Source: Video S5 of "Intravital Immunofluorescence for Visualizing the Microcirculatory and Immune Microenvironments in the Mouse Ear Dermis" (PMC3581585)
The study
The authors surgically expose the dorsal ear dermis of living, anaesthetised mice (BALB/c unless otherwise noted), stain it in place with antibodies, and film immune cells, vessels and matrix with a wide-field fluorescence stereomicroscope.

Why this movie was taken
It is part of testing the method in long imaging sessions, where light damage, reactions to the antibodies or lack of oxygen could be a concern. The tissue is described as untreated (no inflammatory stimulus). Fc receptors are blocked during staining, and the ear is bathed in ascorbate-containing Ringer's solution during imaging. Red: CD45 (Alexa 594), a surface marker of all leukocytes, here including dermal dendritic cells and macrophages. Green: Lyve1 (Alexa 488), a marker of initial lymphatic vessels. Single panel, no optical sectioning. The stated interval is 35 s per channel for about 12 h; many file frames are duplicates. The printed clock appears to be time of day, from 20:20:20 to 08:08:59 the next morning. The scale bar is partly cropped and appears to read 75 µm.

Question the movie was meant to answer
How do the CD45-labelled cells behave in the stained dermis, and does their behaviour change during the session?

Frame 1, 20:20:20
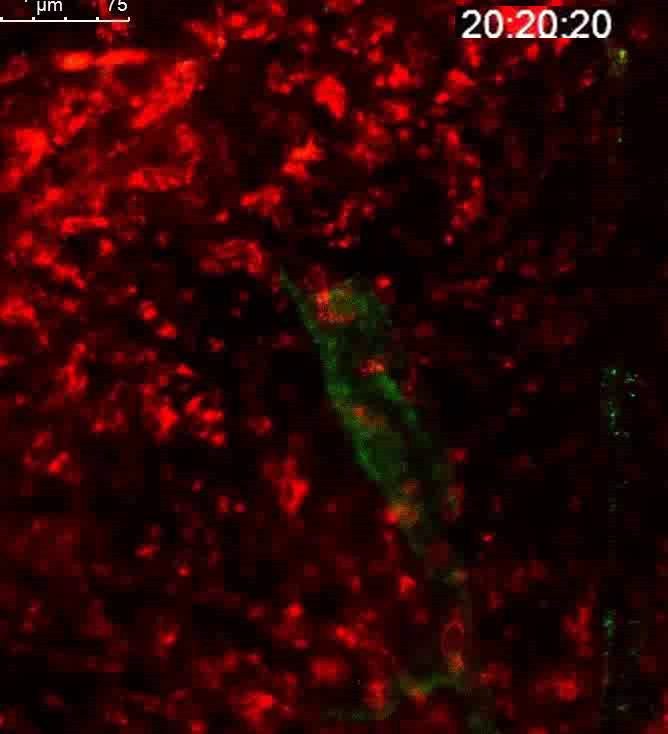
The ear dermis is a collagen-rich tissue populated by resident leukocytes, mainly macrophages and dendritic cells, and drained by initial lymphatics. In other work, many resident dermal macrophages stay in place and probe with short processes, whereas dendritic cells crawl through the matrix and some enter initial lymphatics through gaps between endothelial cells, on their way to the draining node. Here a Lyve1-positive lymphatic, with brighter margins than centre and a side branch at its lower end, crosses a dense CD45-positive population.

The leukocytes are unevenly distributed: they crowd together on the upper-left side of the vessel, where several are elongated and roughly aligned, perhaps along collagen or an unlabelled blood vessel. Elsewhere they are rounded or irregular. Several overlap the lymphatic, but without optical sectioning they could lie inside, above or below it. One near the branch is outlined as a ring, as expected for a surface antigen.

The tissue is nominally uninflamed, yet surgery, antibody binding, light and limited oxygen could each activate or injure cells. The movie tests whether leukocytes stay put, migrate or change behaviour over the night. A single frame cannot show motility, and antibody applied beforehand may miss cells that arrive later.

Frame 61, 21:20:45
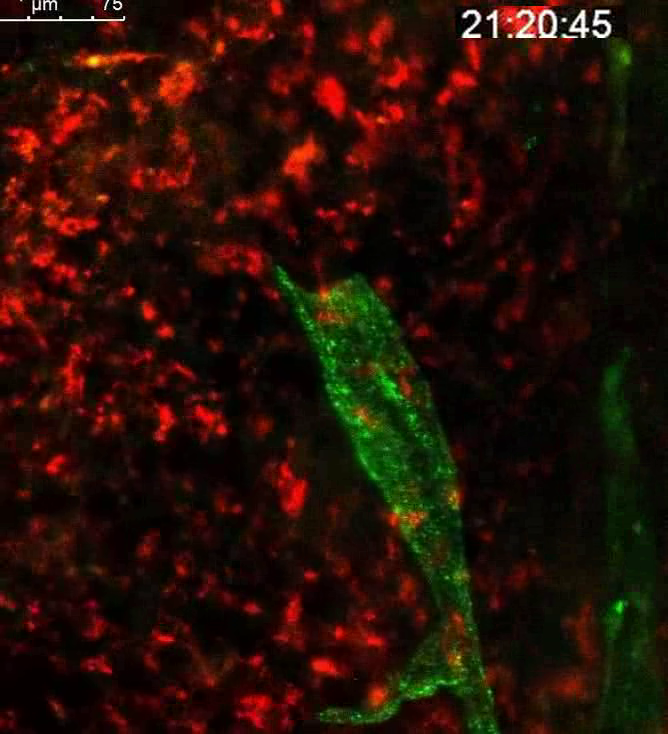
Most dermal leukocytes are holding position rather than migrating: many CD45-positive cells, including the cluster left of the lymphatic and those overlapping it, can be matched across the hour with only small changes in outline. This fits resident macrophages or poorly motile dendritic cells, though CD45 alone cannot tell them apart. In the upper-left crowd, one elongated patch shortens into a compact body as the surrounding CD45 haze fades; a cell may have retracted, or overlapping label may have bleached or washed away.

The Lyve1 signal strengthens early, then grows more granular along the lymphatic wall, and a second probable lymphatic emerges to its right. Continued antibody binding or clustering of bound Lyve1 could contribute, but focus, display gain and early compression prevent reading this as increased expression. Some CD45-positive cells also gain signal in the Lyve1 channel, perhaps Lyve1-positive macrophages or autofluorescence. No leukocyte entry into the vessel is evident.

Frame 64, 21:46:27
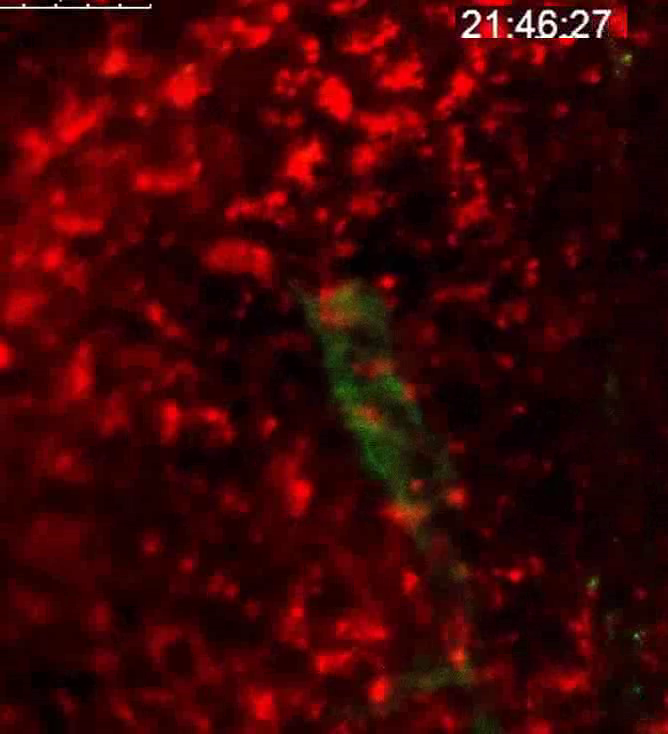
Most of the leukocytes still hold their ground. CD45-positive cells above the lymphatic, in the elongated cluster beside its blunt end and overlapping its wall keep nearly the same arrangement across about 26 minutes. That persistence suits resident macrophages or poorly motile dendritic cells, and shows no wave of recruitment or directed movement to the vessel. A few small cells near the wall stand out more, but they could have been present and dimmer before.

The Lyve1 signal drops sharply, losing its granular texture and the lower vessel's outline, while the second lymphatic fades to scattered puncta. The vessel was unchanged at 21:22:46, so the drop falls within an unrecorded 24-minute gap. CD45 blurs into haze, mostly on the left, so refocusing or tissue tilt or swelling, with altered gain or bleaching, is likelier than vessel regression or Lyve1 shedding. Leukocytes lose their Lyve1-channel signal too, so its earlier gain is weak evidence for Lyve1-positive macrophages.

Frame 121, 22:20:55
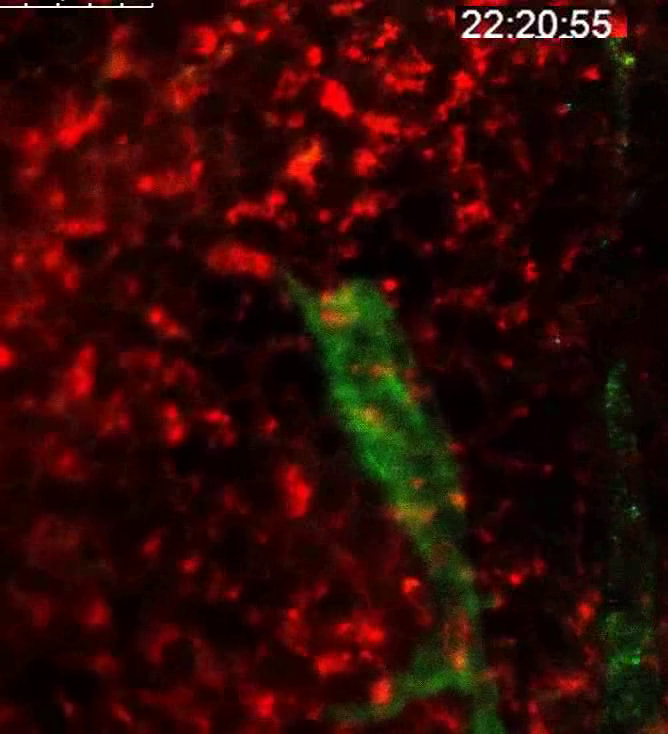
The lymphatics are intact. Over 34 minutes the Lyve1-positive wall gradually reappears along the same course, including the lower vessel, its side branch and the second lymphatic. Regrowth or new Lyve1 expression would be unlikely to restore both vessels so quickly and in step, so this strengthens the earlier view that the drop was not vessel regression or shedding. The CD45 haze clears on the left and a smeared cell beside the vessel sharpens into a compact body, so the tissue is probably settling back into focus, perhaps with a gain change. The tapered Lyve1-positive tip at the blunt end was already faintly visible and is not a new sprout.

Most leukocytes keep their places, including the elongated cell near that tip and those overlapping the wall. Crawling dendritic cells typically cover several micrometres per minute in other work, so these are resident cells or cells that have been immobilised; stillness alone cannot exclude injury. Some leukocytes near the upper edge regain Lyve1-channel signal alongside the vessels, which still does not establish Lyve1 expression.

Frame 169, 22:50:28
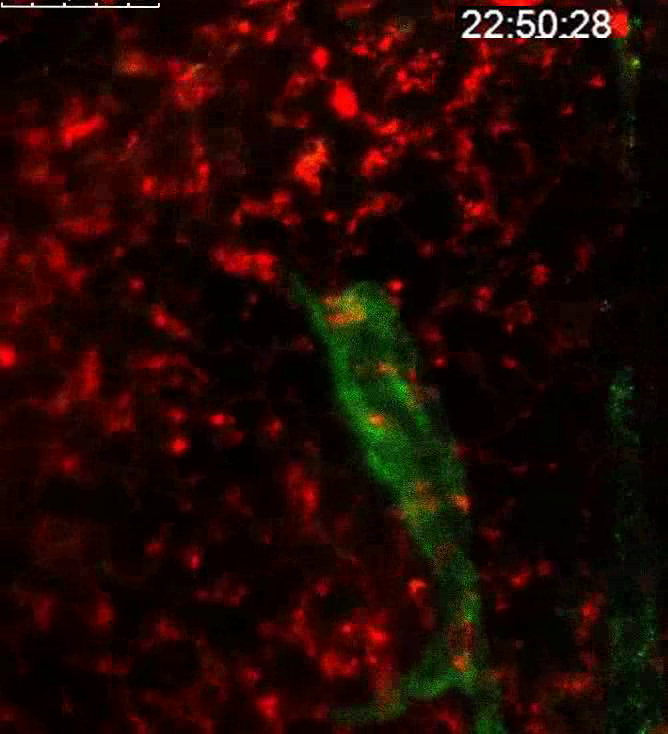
The resident leukocytes remain anchored, and those overlapping the lymphatic show no sign of travelling along it. CD45-positive cells at the blunt end, along the midsection and at the lower wall keep their places relative to the Lyve1-positive wall for another half hour; the slight displacement is shared by vessel and cells, so it is not migration. In other work, dendritic cells inside initial lymphatics crawl at a few micrometres per minute, enough to cover a large part of this segment. The overlapping cells are therefore probably wall-associated or lie above or below the vessel, though immobilised cells inside it remain possible.

The elongated cell near the tapered tip looks more segmented without advancing, which could be slight reshaping. The compact cell left of the lower vessel dims and blurs unevenly over time, while one by the side branch fades more gradually. Focus or bleaching explains this better than departure or death. The second lymphatic also dims while the main vessel stays visible, so its fading is more likely local focus than regression.

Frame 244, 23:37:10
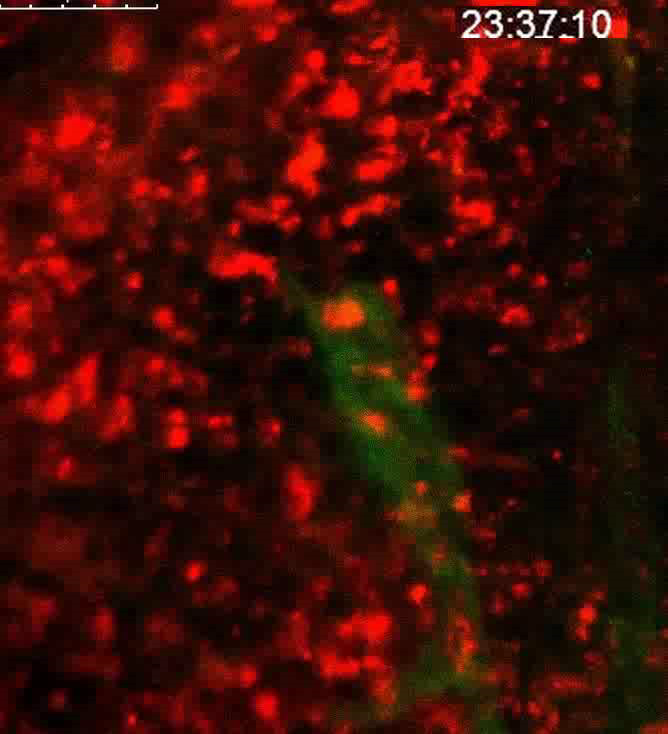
While the CD45-positive leukocytes stay anchored, a small Lyve1-bright body travels inside the outline of the lymphatic. It leaves the side-branch region at about 22:58 and reaches mid-vessel by 23:06, covering roughly 85 µm toward the blunt end, about 10 µm/min. A leukocyte crawling in the lumen, carrying Lyve1 antibody label but little visible CD45, could do this; so could labelled debris carried by lymph, and one passage cannot separate them.

The CD45-positive cell overlapping the blunt end starts as parallel streaks, draws into an oblique patch by about 23:14, and ends as a compact body. The gathering began before the late brightening, so it may be real rounding in place, although a slight focus change could merge the streaks.

Between 23:36:01 and 23:37:10, CD45 jumps in cells and background haze alike. The lymphatic wall keeps its Lyve1 signal, and only its contrast falls as background rises. A change so abrupt and so widespread fits new exposure or display scaling, not recruitment or CD45 upregulation: the bright cells occupy existing positions.

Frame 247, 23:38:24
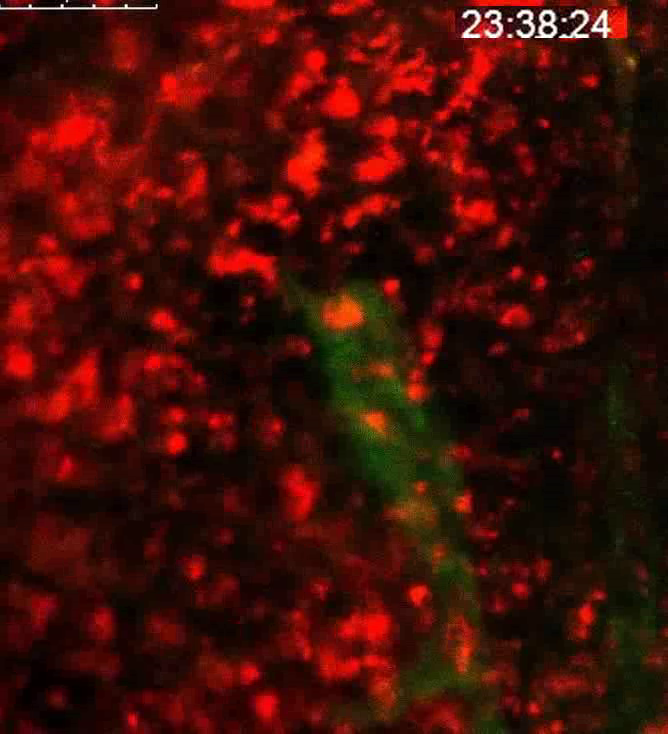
Almost nothing changed in these 74 seconds: the leukocytes stay anchored around the lymphatic. The compact CD45-positive cell over the vessel's blunt end keeps its shape, as does the elongated cell at the tapered tip, so the gathered form is at least stable over a minute. A dendritic cell crawling at the few micrometres per minute seen in other work would shift by about a cell radius at most, so this interval alone is a weak test of motility, but it agrees with the hours before.

CD45 remains bright, and both lymphatics stay low in contrast against a raised background, so the preceding jump was not one-frame flicker; it still fits a sustained shift in gain or focus better than recruitment. Near the upper edge, one CD45-positive cluster looks more drawn out and a cell further left changes outline. These could be small protrusions, but such slight differences within patchy haze may be only focus or compression.

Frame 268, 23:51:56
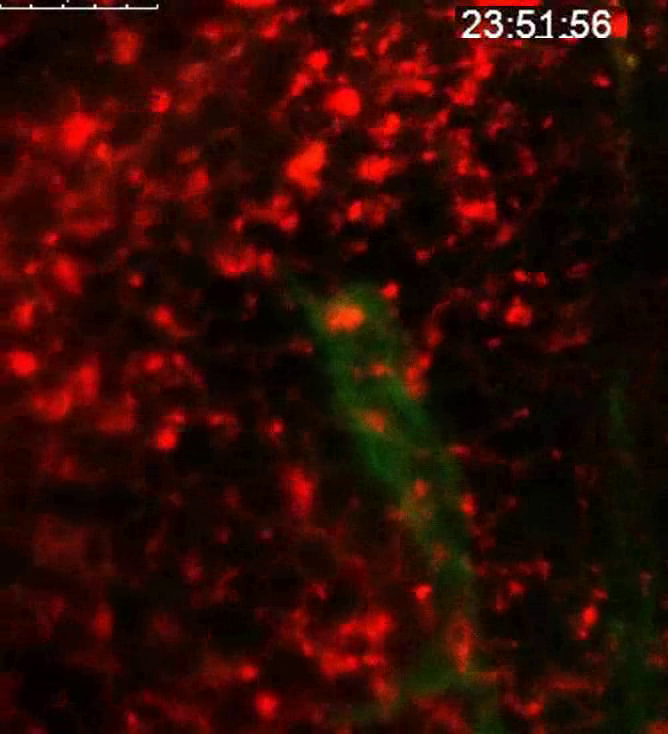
The leukocytes remain anchored, but several of the elongated ones seem to be remodelling in place. Over 13 minutes the CD45-positive cell at the lymphatic's tapered tip changes from a continuous bar to a dimmer, beaded patch, and the oblique cell above the blunt end gradually resolves into separate compact pieces. Neither travels. Retraction of thin processes could do this, or two touching cells separating. However, CD45 haze also declines, so thin, weakly labelled parts may simply be dropping out of focus or below display threshold, as their bright, compact neighbours stay nearly unchanged. Fragmentation from cell death cannot be excluded, but no debris visibly disperses.

Along the vessel's right wall, separate CD45-positive spots progressively join into a curved strand reaching into the dermis. This may be a leukocyte extending a process, or aligned cells coming into focus. The compact cell over the blunt end still does not advance, and no lymphatic entry is evident.

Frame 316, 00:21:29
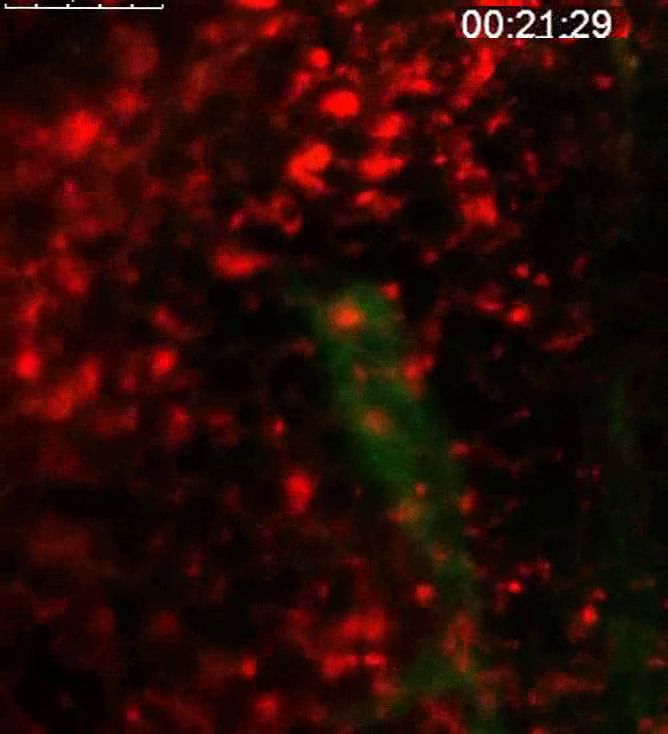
The resident leukocytes keep their stations for another half hour, with small shape changes rather than migration. At the lymphatic's tapered tip, the beaded CD45-positive cell passes through a broader, blurred patch from about 00:06 and ends as a smooth, continuous spindle in the same place. That weakens the earlier suggestion of fragmentation or separating cells; slow reshaping of one cell, or a change in focus, fits better. Just above it, separate pieces join into a curved outline around a dark centre, as surface-restricted CD45 would give, although several touching cells could look the same.

The strand along the vessel's right wall fades and breaks up, so it was not a lasting process and may have been a focus effect. Leukocytes left of the vessel shift together by only about 1 µm, shared with the tissue above it, so image alignment or tissue drift is a likelier cause than crawling. The compact cell over the blunt end neither advances nor visibly enters the lymphatic.

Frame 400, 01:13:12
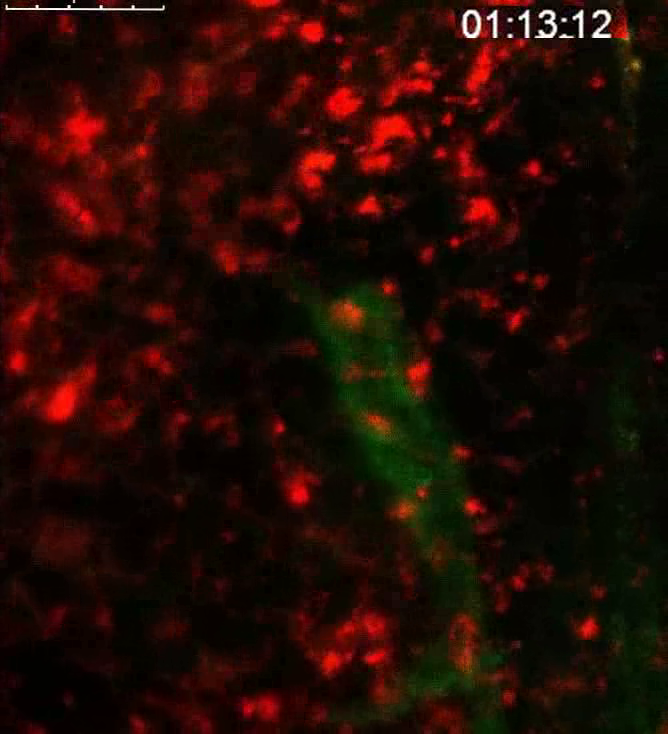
One small leukocyte now crawls while most stay resident. Left of the lymphatic, a compact CD45-positive body leaves the top of a bright patch at about 00:41, crosses a dark gap and settles in the next patch by about 01:01. It covers about 20 µm, roughly 1 µm/min, while its neighbours shift by about 1 µm. In other work dermal dendritic cells average 3.7 µm/min (PMC2583051), so this is slow; a motile process or cell fragment remains possible. It does not approach the vessel.

Above the tapered tip, a lobed CD45-positive cell opens into a ring by 00:28:53, stays ring-like to about 00:46, then becomes a C-shaped body in place. A surface-labelled cell changing shape or tilting through focus could do this, as could two neighbours curling around a gap. The spindle at the tip broadens, regains a taper by 00:46 and ends as a small body with a faint tail, suggesting slow probing in place.

Focus is improving too, which could mimic some changes. The CD45-positive cell over the blunt end holds its station, and no recruitment is evident.

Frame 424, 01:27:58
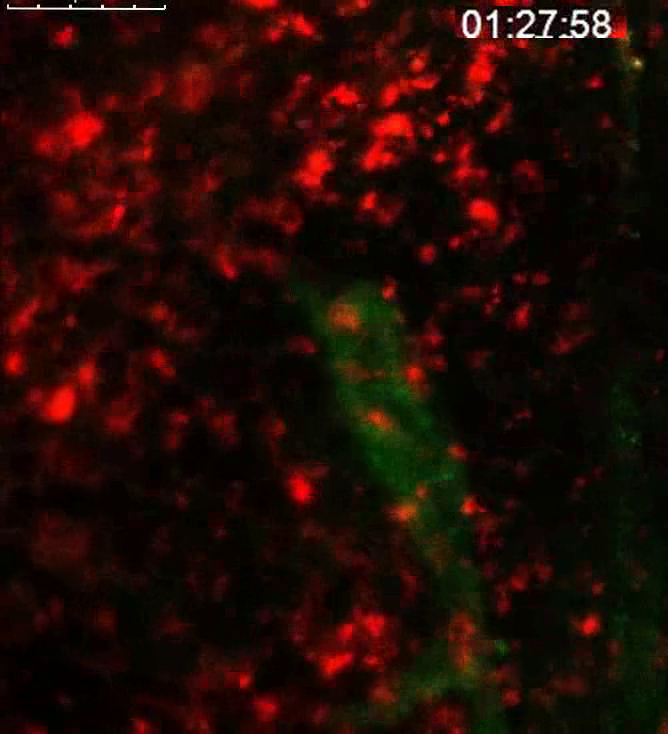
Some leukocytes are reshaping within minutes while remaining anchored. Above the lymphatic's tapered tip, the C-shaped CD45-positive cell gains an upper lobe by 01:18, reopens its notch, becomes ragged with thin projections by 01:25, and ends as an elongated body in place. Nearby cells do not blur or sharpen in step, so this supports active, probably actin-driven probing by a macrophage or dendritic cell more strongly than earlier notes could, though touching neighbours could contribute.

Farther left, the small CD45-positive body that had crossed between patches moves again. It pauses until about 01:20, then shifts about 9 µm in seven minutes in a new direction while the patch behind it dims, and ends as a narrow streak. Continuity through the pause makes crawling likelier than a second cell coming into focus, so not every leukocyte is immobile; a long process sweeping through the patch is a weaker alternative. The cell over the vessel's blunt end holds its place, and no CD45-positive cell visibly enters the lymphatic.

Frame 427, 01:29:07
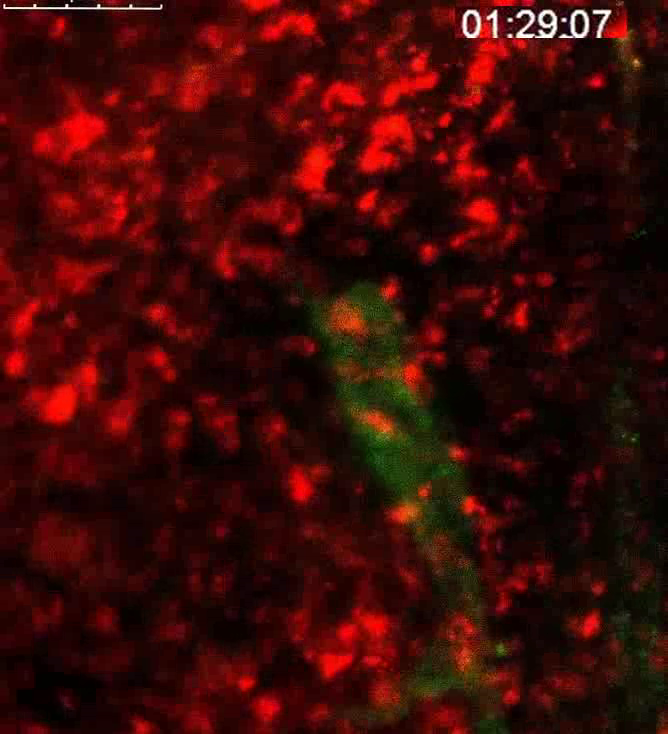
The leukocytes did not move or arrive in these 69 seconds. CD45 signal rises across the whole field, in cells and background haze alike, and Lyve1 in the main lymphatic wall also brightens slightly, while the tapered tip stays faint. Antigen upregulation or recruitment could hardly do this so quickly and everywhere, so a second shift in exposure or display gain, like that at 23:36–23:37, is the likely cause. The small cells right of the vessel that now stand out mostly match faint spots already present, and the cells overlapping its wall keep their places, apart from a small displacement shared with the scale bar.

The brighter signal also reveals dim parts of cells: several bodies in the crowd above the vessel now look broader or hooked. Outlines therefore depend partly on gain, so shape changes are trustworthy only while brightness is steady. A strip beside the vessel's right wall stays dark despite the gain, suggesting that few labelled leukocytes lie there.

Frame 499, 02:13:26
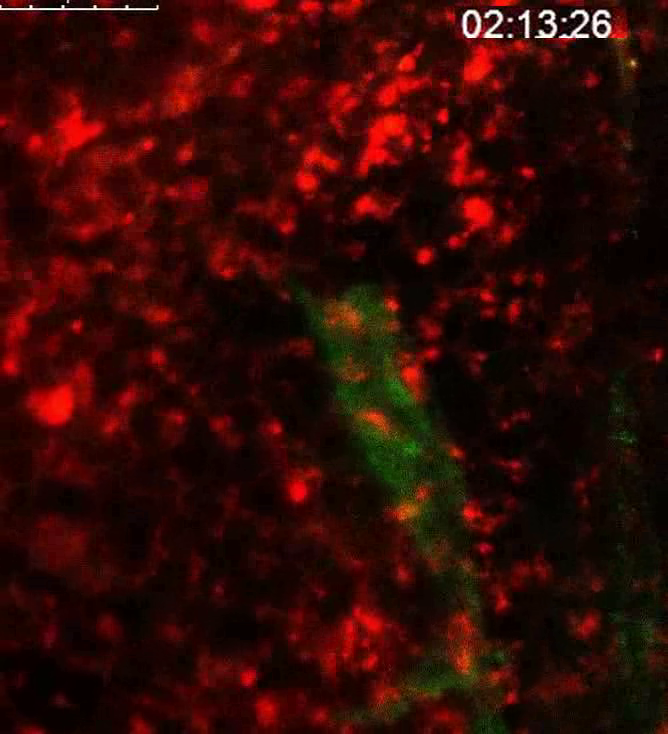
A small Lyve1-bright body moves within the lymphatic while the CD45-positive leukocytes hold their stations. From about 01:30 it travels some 45 µm from mid-vessel toward the blunt end, reaching the CD45-positive cell on the right wall by about 01:42, near 4 µm/min. It lingers beside that cell until about 02:05, then moves back. Pausing and reversing are easier to explain by a patrolling cell than by debris in one-way lymph flow. In other work leukocytes crawl and patrol inside lymphatic capillaries for hours (PMC8161367). It shows little CD45, so its identity is a guess.

Among labelled leukocytes, an upright body left of the blunt end alternates between solid and two-lobed, then ends as a round body under a curved arm; one cell extending an arm or two touching cells could do this. Farther left, a broad patch sharpens into a star with tapering arms, as dendritic cells or macrophages can.

CD45 haze rises near 01:33 and 01:47 before falling, so speckling by the side branch may reflect brightness or focus. No CD45-positive cell visibly travels along the vessel, and no recruitment is evident.

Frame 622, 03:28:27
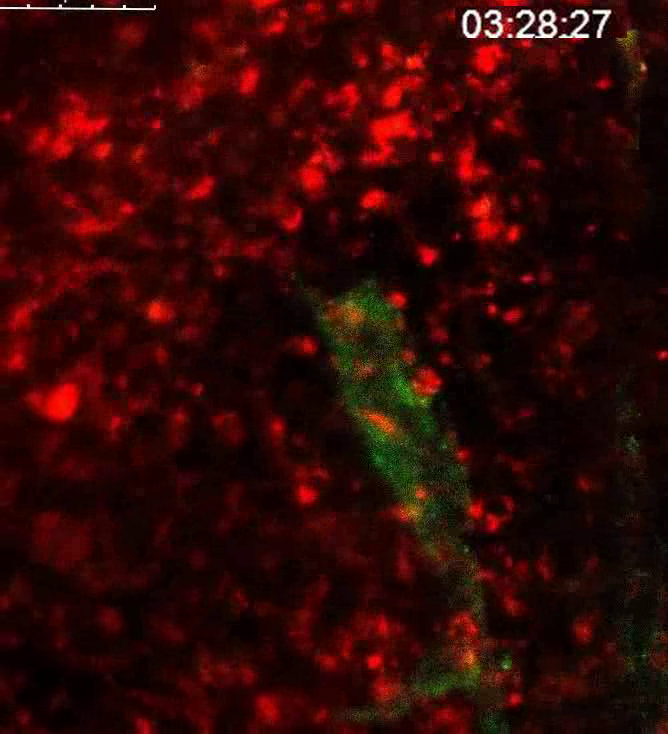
The Lyve1-bright body keeps patrolling the upper lymphatic. It moves back and forth over roughly 35 µm along the right side of the vessel, repeatedly returning to the CD45-positive wall cell. Repeated reversals support active crawling more strongly than a single passage could, although its lumen position and identity remain unproven.

The CD45-positive leukocytes remain resident. The cell just above the blunt end keeps a compact body while its trailing arm dims and returns: it is nearly absent at about 03:17 but visible again by 03:22. Probing by a macrophage or dendritic cell fits, though changing focus could hide a thin arm. On the wall facing the second lymphatic, an elongated cell gathers into a round body by 02:39–02:51 and bulges outward, ending with a dimmer centre. It shifts only a few micrometres, so it looks like rounding at the wall, not departure or entry; early stress from light or low oxygen remains possible.

The star-shaped cell resolves into several lobes, so its arms may have been touching neighbours. A faint spot in the upper crowd brightens as overall CD45 rises near 03:18, so recruitment is unproven.

